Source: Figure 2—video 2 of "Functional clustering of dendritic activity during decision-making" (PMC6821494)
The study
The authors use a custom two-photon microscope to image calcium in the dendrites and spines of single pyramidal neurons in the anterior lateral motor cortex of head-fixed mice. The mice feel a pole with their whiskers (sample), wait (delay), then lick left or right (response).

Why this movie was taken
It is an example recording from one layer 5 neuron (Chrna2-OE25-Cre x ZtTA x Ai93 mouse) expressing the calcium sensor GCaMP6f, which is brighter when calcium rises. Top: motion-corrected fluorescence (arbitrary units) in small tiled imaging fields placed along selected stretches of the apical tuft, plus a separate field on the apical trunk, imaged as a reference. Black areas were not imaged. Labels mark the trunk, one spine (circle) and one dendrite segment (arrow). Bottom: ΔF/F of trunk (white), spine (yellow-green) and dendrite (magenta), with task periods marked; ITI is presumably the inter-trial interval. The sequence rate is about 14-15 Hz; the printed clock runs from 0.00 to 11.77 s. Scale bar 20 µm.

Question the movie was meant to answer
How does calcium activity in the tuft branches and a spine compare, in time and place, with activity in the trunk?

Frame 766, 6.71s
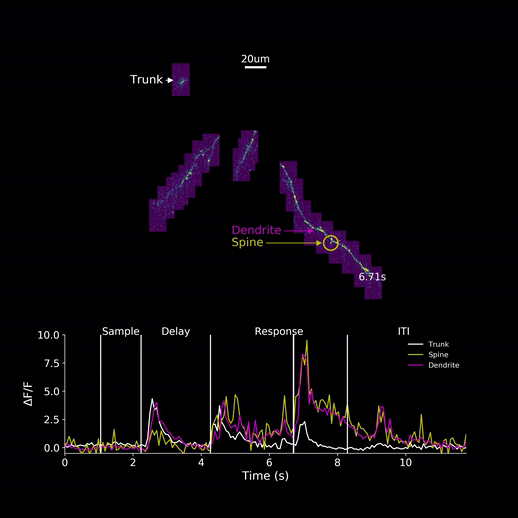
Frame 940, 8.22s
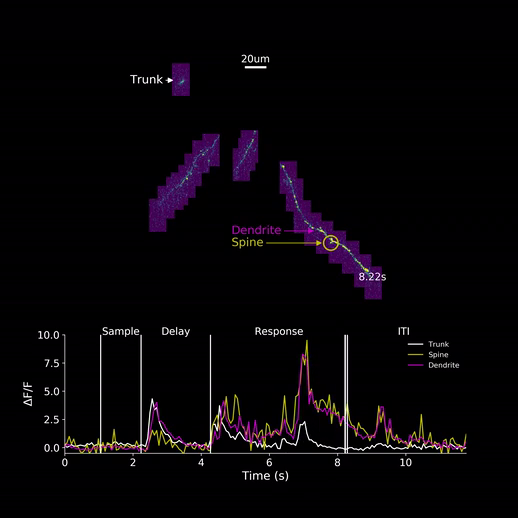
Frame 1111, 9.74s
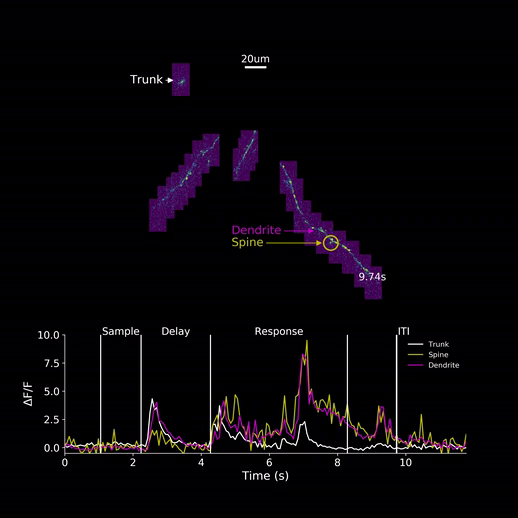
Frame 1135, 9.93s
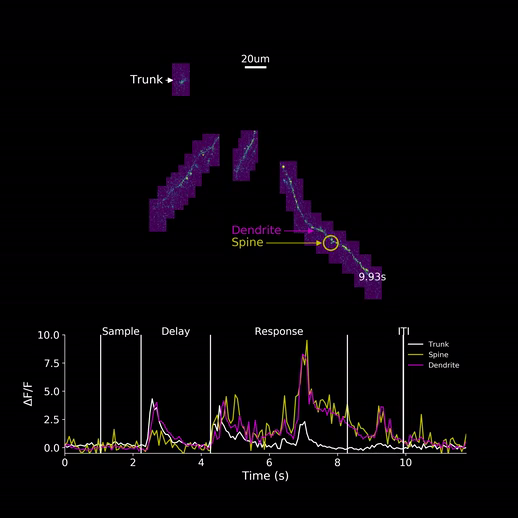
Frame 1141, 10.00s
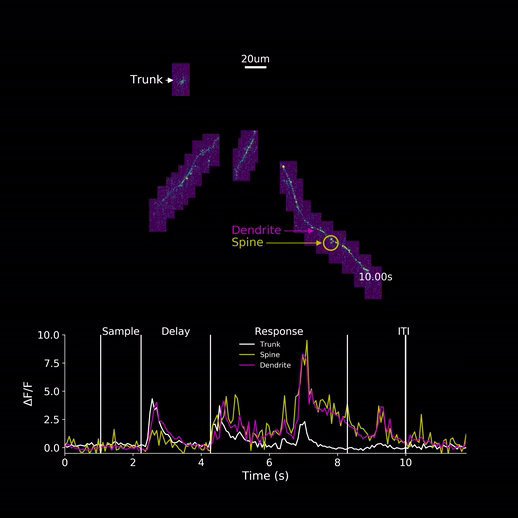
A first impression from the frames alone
Calcium held for over a second in one part of a branch, with a boundary inside the branch. Seen: after the peak near 7 s, the labelled dendrite keeps a slowly falling shoulder (about 3.5 to 2.5) until about 8.2 s and reaches about 0.8 near 8.8 s. The trunk is near zero by about 7.7 s. The upper end of the same branch loses half its added brightness by about 7.1-7.3 s. The delay event cleared from this dendrite much faster. Known: NMDA-receptor plateaus and clustered input can hold a dendritic segment depolarised; GCaMP6f decays in a few tenths of a second after brief loads. Inference: entry continues in one compartment smaller than the branch, so the branch need not act as one unit. Slow extrusion or sensor saturation after a large load is the main alternative.

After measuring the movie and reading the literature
Calcium lingers in part of one dendritic branch
In one recorded trial of one motor-cortex neuron, after a burst of activity that reached every imaged dendrite, calcium cleared within a few tenths of a second in most places but stayed high for over a second around one spot of one branch, fading gradually along that branch; the authors point out this same event in their own figure.

The cause is untested here: the movie has one trial of one cell and no voltage, input or drug data. The observation itself is real. Near 7 s the trunk and all three tuft stretches brighten together. The trunk, the left and middle stretches and the upper 25 µm of the right stretch fall to half within about 0.2-0.4 s. Down the right stretch the fall slows steadily, to a half-time of about 1.8 s near 100 µm, close to the labelled spine, and quickens again beyond it. Removing clipped pixels and labels leaves this intact, and the image does not shift sideways. The authors' tracing shows that stretch as one dendrite.

One detail changes. There is no fixed wall inside the branch: the edge of the bright zone moves down while the far side also dims, leaving 95-105 µm last.

For the cause, the plotted dendrite falls from a ΔF/F of 3.5 to 1.7 in about 0.25 s after the delay event but about 1.05 s after the late event. A sensor or pump answering only to the present calcium level would give equal times. Continued local entry is therefore my preferred reading, at 55%.

Several results cut against it. Position by position, the matched-level contrast is clear only at 85-110 µm. The slowest place is the same, 92-102 µm, in 4 of 4 events, as a fixed difference in clearance would predict, although the half-time there varies threefold. Peak size does not track decay in the late event but does in two of the other three. A history effect of a large load is not excluded. The layer 2/3 movie has a graded shoulder in one stretch, alike in 2 of 2 events, which suits fixed decay as well.

The authors did not overlook this. Figure 2C is this very event and its legend marks 'branch-specific sustained activity'. Figure 2-figure supplement 1B shows a matching tuft at another time with the far part of the stretch held and the upper part not. They measure the after-event excess, liken it to post-plateau potentials and plot decay against amplitude. In slices, glutamate at one spot gave calcium that lasted longest there and shorter 60 µm to either side.

What remains unreported, as far as I read, is the profile along the branch with its shrinking edge and recurring focus. It needs many trials of the public raw data before it counts as more than an example.

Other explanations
1. Fixed local difference in clearance or buffering. About 25% as main cause, and probably a contributor. For: the slowest place is the same in 4 of 4 events, and the layer 2/3 grade is the same in 2 of 2. Against: half-time at 100 µm differs about threefold between events (0.59, 0.92, 1.79, 0.73 s).
2. History-dependent clearance after a large load (stores, mitochondria, loaded buffer), or diffusion. About 14%. For: the late load is the largest on the plotted dendrite. Against: that dendrite falls from 3.5 to 1.6 within about 0.12 s at 9.3 s, though it rebounds to 2.1 and 95 µm itself is less quick. Not excluded.
3. Sensor saturation or display clipping. About 2%. Clipping raises pixel ratios, but the result survives in unclipped pixels and plotted ΔF/F.
4. Focus or motion. About 3%. In-plane shift is at most 0.2 px; depth shift unmeasured.
5. Another labelled process alongside. About 1%; none seen.

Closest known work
PMC6821494 (source, opened): same event and same reading.
PMC3429100 (opened), nearest outside paper: glutamate on mid-basal dendrites in slices gave calcium lasting 5.19 times the somatic voltage half-width at the input site, against 1.63 and 1.37 times at 60 µm to either side (n = 8). Same: longest at one site, shorter both ways. Differs: slice, basal dendrite, imposed glutamate.
PMC4166350 (passages opened): review of dendritic plateaus spreading from an input site.
PMC6974354 (passages opened): L5 tuft in visual cortex; global events dominate, and buffering is warned to change decay times.
Milojkovic 2007 and Antic 2010, cited by the source, not opened.
Left as new: only the micrometre profile with its shrinking edge and a recurring focus, in one trial.

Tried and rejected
Nearest-colour inversion lost bright pixels and was replaced by luma inversion. A matched-level test in display units (50 to 25) showed little difference at 70-90 µm; repeated at three levels and four events, it supports the contrast clearly only at 85-110 µm. A fixed boundary was rejected because the edge moves. Clipping and in-plane drift were rejected as main causes. In the layer 2/3 movie, bins missing the dendrite were ignored and the stretch by the soma may carry soma light.

